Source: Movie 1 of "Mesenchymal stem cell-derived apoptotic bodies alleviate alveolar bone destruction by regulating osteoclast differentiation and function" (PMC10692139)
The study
The authors collect apoptotic bodies (ABs, vesicles of about 1 to 5 µm released by dying cells) from mouse bone marrow mesenchymal stem cells kept under hypoxia for 72 h. They test what these ABs do to osteoclasts, the bone-resorbing cells, and to bone in a mouse periodontitis model, and ask whether the membrane protein DC-STAMP plays a part in how ABs and cells interact.

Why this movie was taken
It is a live observation of ABs from stem cells not lacking DC-STAMP, placed with pre-osteoclasts (osteoclast precursors from mouse bone marrow). A companion movie uses ABs from DC-STAMP knockout mice. The ABs are stained red with the membrane dye PKH26; the cells appear in grey transmitted light. Single panel, 10x magnification. Faint green is visible in places; the caption for this movie does not explain it. Frame interval, total duration and scale bar are not given.

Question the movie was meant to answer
How do the red ABs and the pre-osteoclasts behave towards each other over time, and where do the ABs end up?

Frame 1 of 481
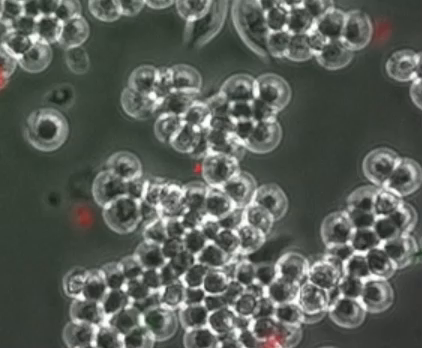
Pre-osteoclasts are mononuclear cells of the monocyte-macrophage lineage. In bone, M-CSF keeps them alive and RANKL drives them to fuse into multinucleated, resorbing osteoclasts, a step that requires DC-STAMP. Like their macrophage relatives they can also engulf dying-cell debris, usually by recognising phosphatidylserine on its surface. The stem-cell apoptotic bodies here retain DC-STAMP, so the movie asks whether precursors meet them, bind them, and then take them up or fuse with them. PKH26 sits in lipid membrane, so it tracks the bodies' membrane but could also report dye transferred to a cell.

At the start, most precursors are rounded and packed into clumps, with bright phase halos that suggest weak spreading; a few elongated cells near the upper clumps appear better spread. No obvious multinucleated osteoclast stands out, though tight packing would hide fusion. The apoptotic material is sparse and mostly still outside cells: one compact PKH26 spot lies beside a rounded precursor where two clumps meet, and two diffuse patches, probably out of focus or aggregated, lie in or beside open medium. Two other patches overlap clumped cells, but a projected view cannot separate attachment from internalisation. Uptake is therefore not yet established. The faint second fluorescence in a few cells has no stated identity.

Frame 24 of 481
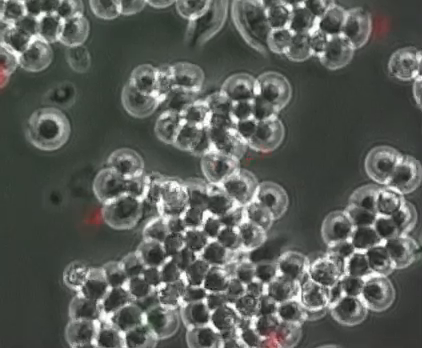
Apoptotic bodies are now meeting precursors, but contact does not yet mean capture. The compact PKH26-stained body beside the rounded precursor between the two clumps crosses that cell's outline, reappears on its far side, and ends as faint signal at the edge of the upper clump. It advances about half a cell diameter between successive images, at the same pace over the cell as beside it, so the precursor gave it no measurable tether and it probably passed over or under; its stillness at the start is one repeated image. A body taken into a phagosome should stay with its host. Apoptotic bodies have no known means of propelling themselves, and steady fluid drift explains this motion best. Faint PKH26 left over the precursor could be transferred membrane or a fragment, but video compression can leave similar ghosts.

The diffuse patch in open medium moves more slowly toward the small left-hand group and now abuts a rounded precursor, which sends out no visible engulfing protrusion. The other patches largly hold their places, consistent with adhesion but not proof of uptake.

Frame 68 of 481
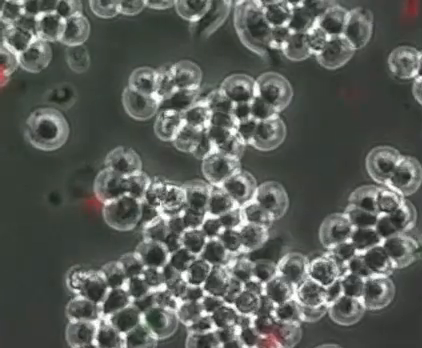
The precursors are not holding the compact apoptotic body. It skirts the outermost cell of the upper clump without slowing, then travels into open medium as a fainter, blurrier spot, probably rising out of focus, and loses pace only there. Passing a cell left no sign of adhesion, whereas slower fluid away from the clump could explain the later drop in speed. The PKH26 trace left over the rounded precursor has gone too, so lasting membrane transfer there now looks unlikely and the trace was probably an image ghost. The patch beside the upper right clump also moves away in a similar direction, which fits fluid drift better than anything the cells do.

The patch beside the small left-hand group behaves differently. It shifts along the cell margin and settles at the notch between two precursors, still outside them. Two membranes meeting there could offer more adhesion area, or simply a mechanical trap. The lower patch still overlaps its clump, but its depth is unresolved.

Within the large clump, precursors jostle and a few granular cells keep changing shape. This shows active surfaces or perhaps dying cells, with no clear fusion.

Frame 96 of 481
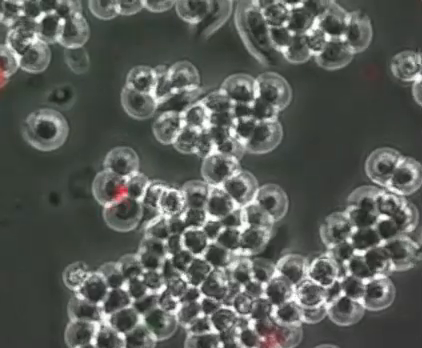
The body at the notch has now moved in among the precursors of the small left-hand group, the closest engagement so far. It first creeps inward along the boundary between the two cells as its PKH26 signal sharpens, then shifts quickly to the point where three cells meet, leaving weaker signal along its path and over the lower cell. The notch was therefore a stopover rather than a lasting trap. The precursors may be drawing it inward by membrane adhesion and cortical movement, with DC-STAMP perhaps contributing, but it could also be sliding over them. Its position at a junction doesn't show that any one cell has engulfed it, and the weaker signal could be fragments or transferred membrane.

The faint body in open medium keeps drifting away from the central clumps toward the rounded precursors beyond, whereas the lower patch stays with its clump. Two granular cells beside the left-hand group churn and end as distinct rounded outlines, perhaps blebbing, with no clear fusion.

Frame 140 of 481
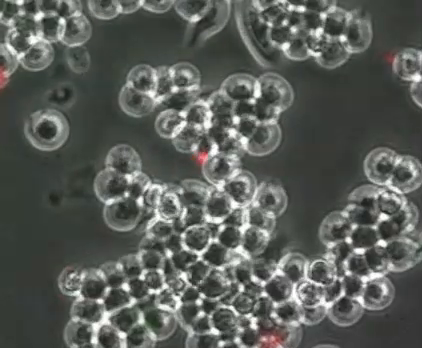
The precursors of the left-hand group did not engulf the apoptotic body: it leaves them whole. It slips from the three-cell junction over the small neighbouring cell, dimming on the way, pauses at the group's edge, then crosses open medium and is slowing as it enters the notch between the upper clump and the rounded precursor linking it to the lower one. No clear PKH26 remains on the group, so the earlier trail was probably not stable membrane transfer, and active drawing-in now looks less likely than sliding over the surface.

The faint drifting body stalls for several images in open medium, with no cell visibly touching it, before sharpening against a rounded precursor beyond the clumps. A pause alone is therefore not evidence of adhesion; uneven flow or the dish floor could produce it. A small newcomer runs past a granular cell on the lower clump's edge without a clear stop, and the faint signal on that cell's rim is probably a ghost. All three travel in broadly the same direction, which favours fluid carriage over cell-guided capture. The lower patch stays put, still the better candidate for firm attachment or uptake.

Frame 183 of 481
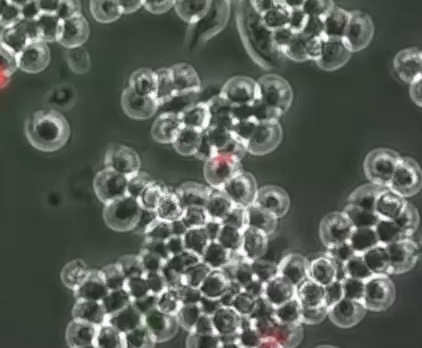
The rounded linking precursor and the upper clump now stop the apoptotic body where they meet. The PKH26-stained body continues over the precursor's shoulder at a falling pace, reaches that contact about a third of the way through the interval, and hardly shifts afterwards. Its compact signal broadens into a lobed band along the contact. The body may be flattening against the membranes, wedged between cells or breaking up. Adhesion could hold it, perhaps with DC-STAMP contributing, but the drift was also carrying it into the gap between two cells, so wedging is as plausible. It earlier stayed against the left-hand group for longer than this and still left, so the hold is not yet exceptional. The signal stays at the margin, and engulfment or membrane fusion is not shown.

The other two are not kept. The body beside the far precursor lifts off and leaves the field. A small faint spot, probably the one last seen at the granular cell, passes over the left-hand group and neighbouring cells into open medium. Both continue in the earlier direction, supporting fluid carriage with selective arrest. The lower patch remains with its clump, shifting slightly in shape, and the precursors show no clear fusion.

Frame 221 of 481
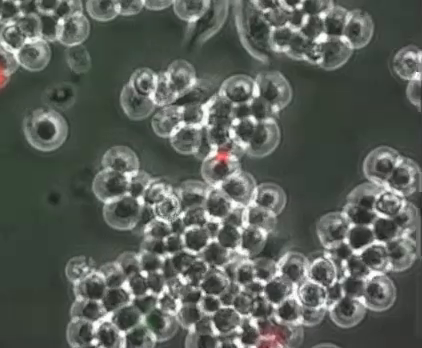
The linking precursor and the upper clump keep hold of the same apoptotic body throughout, now longer than it stayed at the left-hand notch, though not yet longer than its whole reversible stay with that group. Its PKH26 signal draws in from a lobed band to a compact, brighter spot about midway through the interval, then stays at the contact. This weakens my suggestion that it was breaking up or flattening irreversibly; a small cluster turning or settling between the cells is more likely. The dye does not visibly spread around the precursor's outline, so there is no sign of membrane fusion. Stable adhesion, perhaps involving DC-STAMP, or wedging could hold it. Early uptake remains possible, but the body has not moved deeper into either cell.

A tiny, faint spot briefly crosses open medium toward the clumps and is lost without visible capture. The lower patch stays with its clump. Granular cells beside the left-hand group keep churning, suggesting live surface activity or blebbing, while the precursors show no clear fusion.

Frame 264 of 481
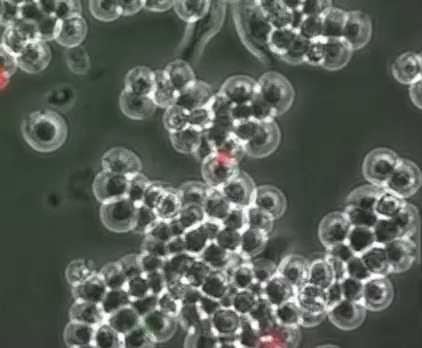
The linking precursor and the upper clump still hold the apoptotic body, which has now stayed at their contact through three successive intervals. Its PKH26 signal changes between lobed and compact without leaving that site, so the body, or a small cluster, probably turns or is nudged as the neighbouring membranes move. Such long retention fits firm adhesion, to which DC-STAMP might contribute, but wedging between the cells would look the same. The signal still sits at the margin and does not spread around either cell, so neither engulfment nor membrane fusion is shown. The patches at the lower clump and the upper left group also stay with their cells, and no drifting body is seen to arrive.

The precursors are more active than the bodies. At the upper clump's left edge, a granular cell contracts late in the interval into a smaller, sharper outline, and a flattened neighbour becomes rounder. This could be normal cortical contraction or early cell death; neither cell visibly carries PKH26, so nothing links it to the bodies.

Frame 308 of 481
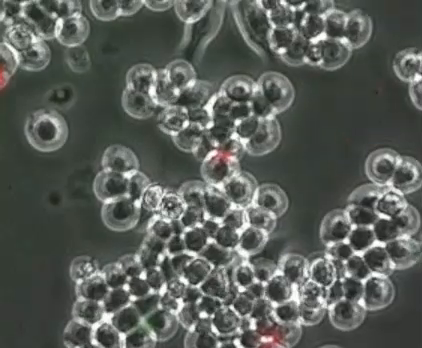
The linking precursor and upper clump still hold their apoptotic body through a fourth interval, while a much smaller PKH26-stained particle passes without being kept. It appears in open medium beside the linking precursor and travels steadily away, past the far cells' level, in the same general direction as earlier drifters and faster than the larger bodies moved, so fluid probably carries it. Its straight path, followed backwards, runs across the precursor itself, about half a cell diameter from the held body. A separate particle passing over the cells is therefore likelier than a fragment shed by that body, whose signal stays at the margin and is no weaker afterwards.

Two granular precursors beside the left-hand group gradually shrink into sharp, bright, rounded outlines and partly detach from their neighbours. This looks more like apoptotic rounding than before, although cortical contraction could do the same; neither visibly carries PKH26. By contrast, the cell that contracted at the upper clump's edge has broadened again, so its contraction was reversible and early death is now less likely. No fusion is evident.

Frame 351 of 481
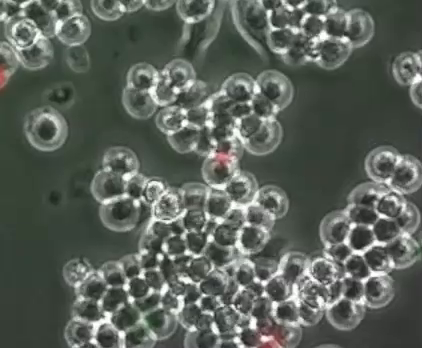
The linking precursor and upper clump keep the apoptotic body through a fifth interval, and its PKH26 signal narrows from a lobed band to a smaller spot at the same contact. Retention is firm, but the narrowing could be turning, tighter packing or early uptake; no dye spreads around either cell. A tiny PKH26-stained particle shows over one of the paired precursors across the medium in one image and is beyond it, near the limit of the field, in the next. It passes that cell at the same pace as other small drifters, so the precursor does not catch it, and it lies off the path of the particle seen earlier, so it is probably a different one. The lower patch changes shape but stays with its clump.

The larger granular cell beside the left-hand group broadens again, while its smaller neighbour briefly forms a smooth, pale swelling that subsides. This looks like reversible contraction and blebbing, so I leaned too far toward apoptotic rounding earlier. At the large clump's right edge, cells shift slightly around a gap holding a dark, flat structure that was already there, with no clear spreading or fusion.

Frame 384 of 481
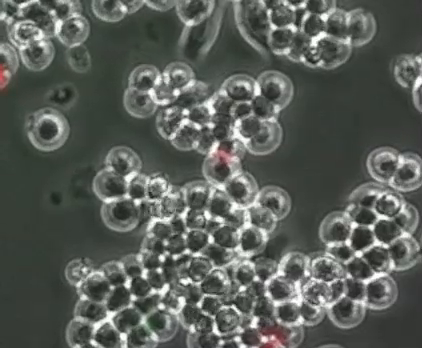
The linking precursor and the upper clump hold the apoptotic body through a sixth interval, and this contact is still stable rather than progressing. The PKH26 signal stays at their shared margin, changing only slightly in outline. It does not move deeper into the precursor or spread around it, so firm adhesion or wedging explains it as well as early uptake would. The lower and upper-left patches also stay with their cells, and no drifting body clearly arrives, so this stretch offers no new capture to test.

The granular pair beside the left-hand group keeps contracting and relaxing. The larger cell loses its sharp, bright outline, develops a smooth pale bulge, rounds partly, then ends low and poorly outlined; its smaller neighbour briefly becomes smooth and pale before turning granular again. Repeated recovery favours cortical blebbing, though slow death isn't excluded. The compact granular cell at the upper clump's left edge also broadens. None visibly carries PKH26, and no precursor fusion is clear.

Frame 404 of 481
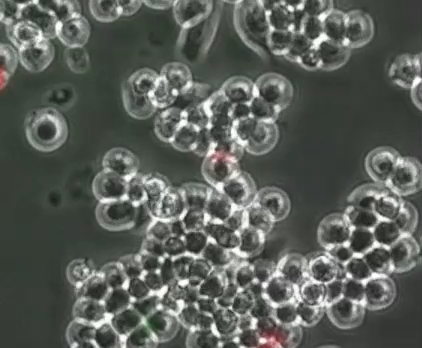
The linking precursor and the upper clump hold the apoptotic body through a seventh interval, but its PKH26 signal loses its downward lobe and settles into a thinner, fainter band along their contact. The body may be turning, or spreading against the precursor's upper membrane; it still does not move deeper or spread around the cell, so neither engulfment nor fusion is shown. The other two patches stay put.

The precursors are changing more. At the upper clump's left edge, one cell becomes granular and presses onto its lower neighbour, which stretches until a smooth outer margin runs alongside both. An inner outline persists, so overlap is likelier than fusion. In the left-hand group, the lowest cell, a stable round cell until now, elongates along one axis late in the interval and its dark centre lengthens with it. That could be the start of division or of spreading; it remains a single outline so far. The larger granular cell beside it regains a sharp outline, loosens, then rounds up again, while its smaller partner softens, which again favours reversible cortical activity.

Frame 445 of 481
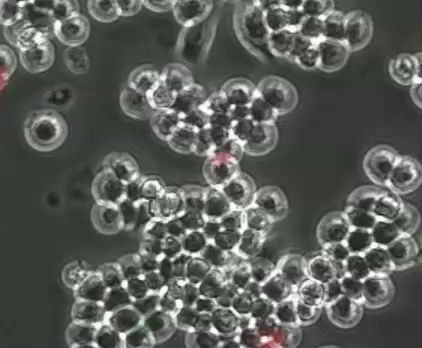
A precursor in the left-hand group most likely divides here. The lowest cell, round for most of the movie and elongated at the end of the last interval, first shows two dark domains inside one outline, then a cleft cuts in from its free margin, and two cells stand side by side, a rounded one slightly smaller than the original and a darker, narrower one. They remain distinct. My spreading suggestion was therefore probably wrong. Two stacked cells sliding apart could look similar, but no second outline showed before. Cultured osteoclast precursors do still divide, and RANKL can even leave their division incomplete, giving polyploid cells (PMC4751386); here the separation looks complete.

The linking precursor and upper clump still hold the apoptotic body, now through an eighth interval. Its PKH26 signal stays a faint band along the contact, bunching slightly at the end, and moves no deeper into either cell; the other two patches also stay put. At the upper clump's left edge, the stretched cell draws back and two rounded outlines reappear beside the granular cell, supporting overlap over fusion. The smaller granular cell beside the left-hand group contracts to a sharp outline while its larger partner becomes smoother and paler.

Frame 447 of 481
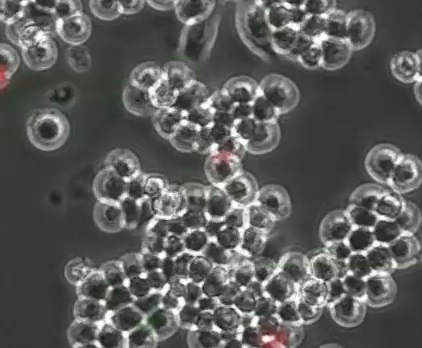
The precursors change little over this very short stretch, and the linking precursor and upper clump still hold the apoptotic body. Its PKH26 signal looks slightly more compact, but stays at their contact and within the range of shapes seen before, so it adds no evidence for uptake or membrane fusion. The lower and upper-left patches also keep their places relative to their cells. The whole field shifts together by a small step, which is not cell migration.

The one modest change is in the granular pair beside the left-hand group: the larger cell loses its smooth, pale look and becomes coarsely textured again, and its smaller partner turns more granular inside. That fits the surface activity they have shown throughout, probably cortical contraction and blebbing, though a single step cannot rule out a slight change of focus. Neither visibly carries PKH26.

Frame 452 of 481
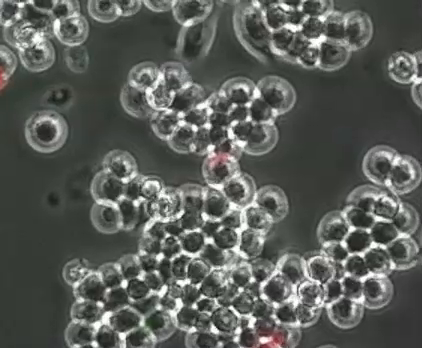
The linking precursor and upper clump still hold the apoptotic body, and it is no closer to being shown inside either cell. The PKH26 signal stays put, then in the last step thins into a slightly slanted band along the contact, with a short lobe over the precursor's shoulder. The signal has taken similar shapes before, so the body is probably turning or being nudged by the membranes around it. No dye spreads around the precursor, and the other two patches stay with their cells.

The granular pair beside the left-hand group looks smoother in its smaller cell and coarser and lumpier in its larger one in that last step. Every cell in the field gains crisper detail at the same moment, including those far away, so a focus shift explains much of this and it is weak evidence for a new contraction. Neither cell visibly carries PKH26, and no precursors clearly fuse.

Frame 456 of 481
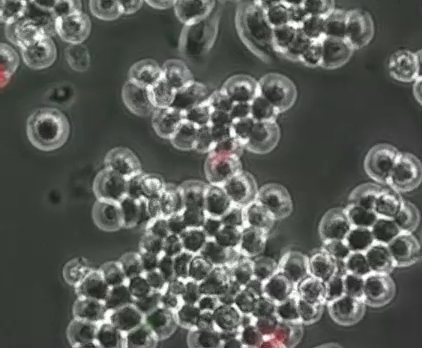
The linking precursor and upper clump keep the apoptotic body at their shared contact, so stable retention remains the best reading. Its PKH26 signal ends as a slightly fuller band with a short lobe over the precursor's shoulder, which fits a small turn or nudge, or simply softer focus. It moves no deeper and does not spread around the cell, and the other two patches stay with their clumps.

The precursors show no change that can safely be called biological. The granular pair beside the left-hand group loses its sharp outlines and lumpy texture, but all cells across the field blur together in the same single step, so this is not evidence that the pair relaxed, nor does it count against slow death. Inside the large clump, one precursor looks darker and broader along its lower edge, which may be a small shift among its neighbours or the same blur, with no clear fusion.

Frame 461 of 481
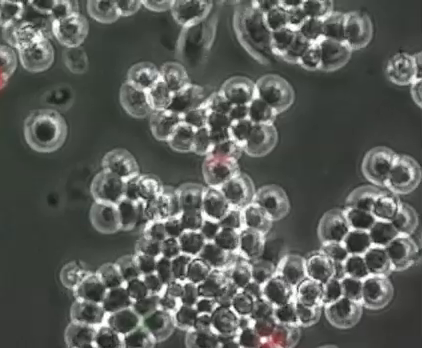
The linking precursor and upper clump still retain the apoptotic body at their shared contact, with no new sign of uptake. Its PKH26 signal ends slightly thinner and more spread along that margin, within the range of shapes seen before, so a small turn or nudge by neighbouring membranes is likely. The dye does not spread around the precursor, and the other two patches stay with their clumps.

The granular pair beside the left-hand group looks coarse and lumpy again in the last step, but detail returns to cells across the whole field at once. That mirrors the blur just before, so focus accounts for most of the apparent reversal and a fresh contraction is not established. Inside the large clump, the precursor that had looked broader along its lower edge is less distinct there, so that change was transient or optical, with no clear fusion.

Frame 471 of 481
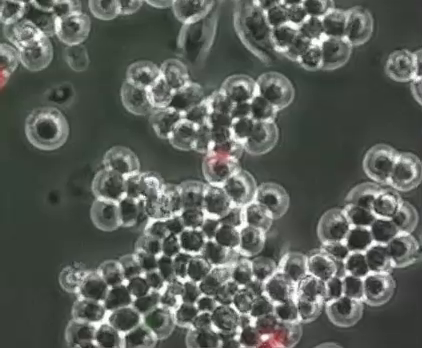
The linking precursor and upper clump still hold the apoptotic body. Its PKH26 signal draws in from a spread band to a brighter, more compact spot late in the interval, reversing the recent thinning. That fits a body or small cluster turning between moving membranes. It moves no deeper into either cell, so uptake remains unproven, and the other two patches stay with their clumps.

The granular pair beside the left-hand group is the most active. The larger cell coarsens and broadens first, while focus across the field is steady, so this is probably a real change of its surface, by blebbing or pressing over its partner. The later loss of the smaller cell's round outline, and of the border between them, comes as the whole field softens, so it shows neither fusion nor a new contraction. A granular cell at the large clump's lower left edge also becomes rounder and more speckled, and a sharply rimmed precursor inside the clump fits closely against its neighbour as its rim fades. Surface activity also occurs in cells without visible PKH26, so the bodies need not be driving it.

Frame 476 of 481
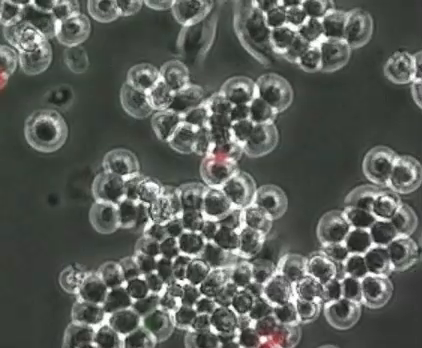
The granular pair beside the left-hand group remains two separate cells: the border I could hardly follow in the last note is clear again. In a single late step, the smaller cell regains a smooth, bright, rounded outline and the larger one a coarse texture with a sharp margin. Cells across the whole field, even an isolated one, sharpen by a similar amount at that moment, so restored focus is the main reason. The clear border argues against fusion, but this step is not good evidence for another round of contraction, and slow death remains possible.

The linking precursor and upper clump still hold the apoptotic body. Its PKH26 signal ends as a smaller spot with less of a lobe over the precursor's shoulder, probably from turning or the same focus change. It moves no deeper into either cell, so retention is supported but uptake isn't. The other two patches stay with their clumps.

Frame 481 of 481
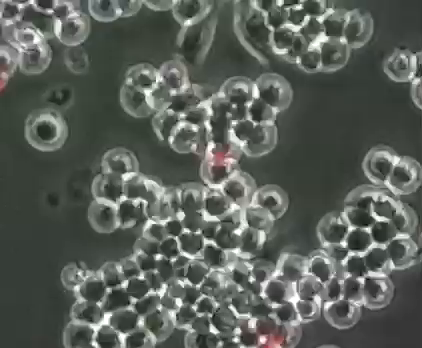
The linking precursor and upper clump still hold the apoptotic body as the movie ends, with its PKH26 signal at the same contact. In the last frame a weak tint also reaches nearby precursors and cell texture is lost across the whole field at once. That is compression, so it is neither dye transfer nor a loss of granular cells or fusion. Just before it, the larger cell of the granular pair draws into a narrower, rounder outline while its smaller partner gains internal texture, consistent with continued cortical contraction and blebbing.

Over the movie, small drifting bodies passed precursors without being kept, and one larger body stayed with the left-hand group for about a fifth of the movie, left, then lodged at a cell-cell margin for the rest; two other patches stayed with their clumps. This supports retention at some sites, by adhesion or wedging. Neither engulfment nor membrane fusion was resolved, and whether DC-STAMP matters needs comparison with the knockout bodies.

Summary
Osteoclast precursors belong to the macrophage lineage, so they could bind, engulf or fuse with stem-cell apoptotic bodies. Here, most moving bodies were not kept. One compact PKH26-stained body crossed the linking precursor at about half a cell diameter per image, no slower over cells than in open medium, and left (frames 1–68). Another lay against the left-hand group, moved to a three-cell junction (frame 96), left, slowed beside the linking precursor (frame 140) and lodged where that cell meets the upper clump by about frame 155. It stayed there to frame 481, wandering only about an eighth of a cell diameter. Its signal alternated between lobed and compact, dimmed by roughly a third between about frames 223 and 463 while the lower patch did not, then partly recovered, so turning or a change of depth is likelier than irreversible loss of dye. Bodies shared a broad direction, suggesting fluid carriage. Two other patches stayed with their clumps from frame 1, so their arrival was not seen. One precursor probably divided, and no precursor fusion was clear. Without a frame interval, durations cannot be given in minutes.

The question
The movie answers the question partly. Bodies drift to precursors and often pass or leave (frames 24–140), but one becomes durably retained at a cell-cell margin (frames 183, 384, 452 and 481), and the lower and upper-left patches remain with cells. Whether they end up inside is unresolved: this projected view cannot separate surface attachment from early uptake, and the held signal neither moves deeper nor spreads around the precursor. The stronger tint at frame 481 is compression. In the knockout companion, the main body also stays beside a clump throughout, but in the medium at its edge, wandering about half a cell diameter, roughly four times as far; another crosses a four-cell group and leaves (frames 398–443). That fits weaker attachment without DC-STAMP, but one main body per movie, at different sites and with different dyes, cannot establish it.

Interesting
First, the larger body paused and finally lodged where precursors meet (frames 44–183). Junctions might concentrate adhesion molecules, or simply trap particles. Another body stalled in open medium (frames 94–119), so pausing alone does not show adhesion, and a preference is uncertain. Inert beads of matched size, phosphatidylserine blocking and confocal imaging under controlled flow would separate these.

Second, granular precursors beside the left-hand group contracted, bulged and recovered without visible PKH26 (notably frames 303–404). I am fairly confident of reversible shape change there, less so of its cause: cortical blebbing is likely, slow death possible. Their texture swings in frames 452–476 mostly follow focus. Myosin inhibition, with annexin V and a caspase reporter, would test this.

Third, the lowest cell of the left-hand group, round until about frame 389, elongated (394–404), cleaved (408–413) and became two cells that stayed separate. I favour division, with moderate confidence, over two stacked cells parting. Precursor cultures can divide, sometimes incompletely (PMC4751386). Live nuclear and membrane labels would decide.

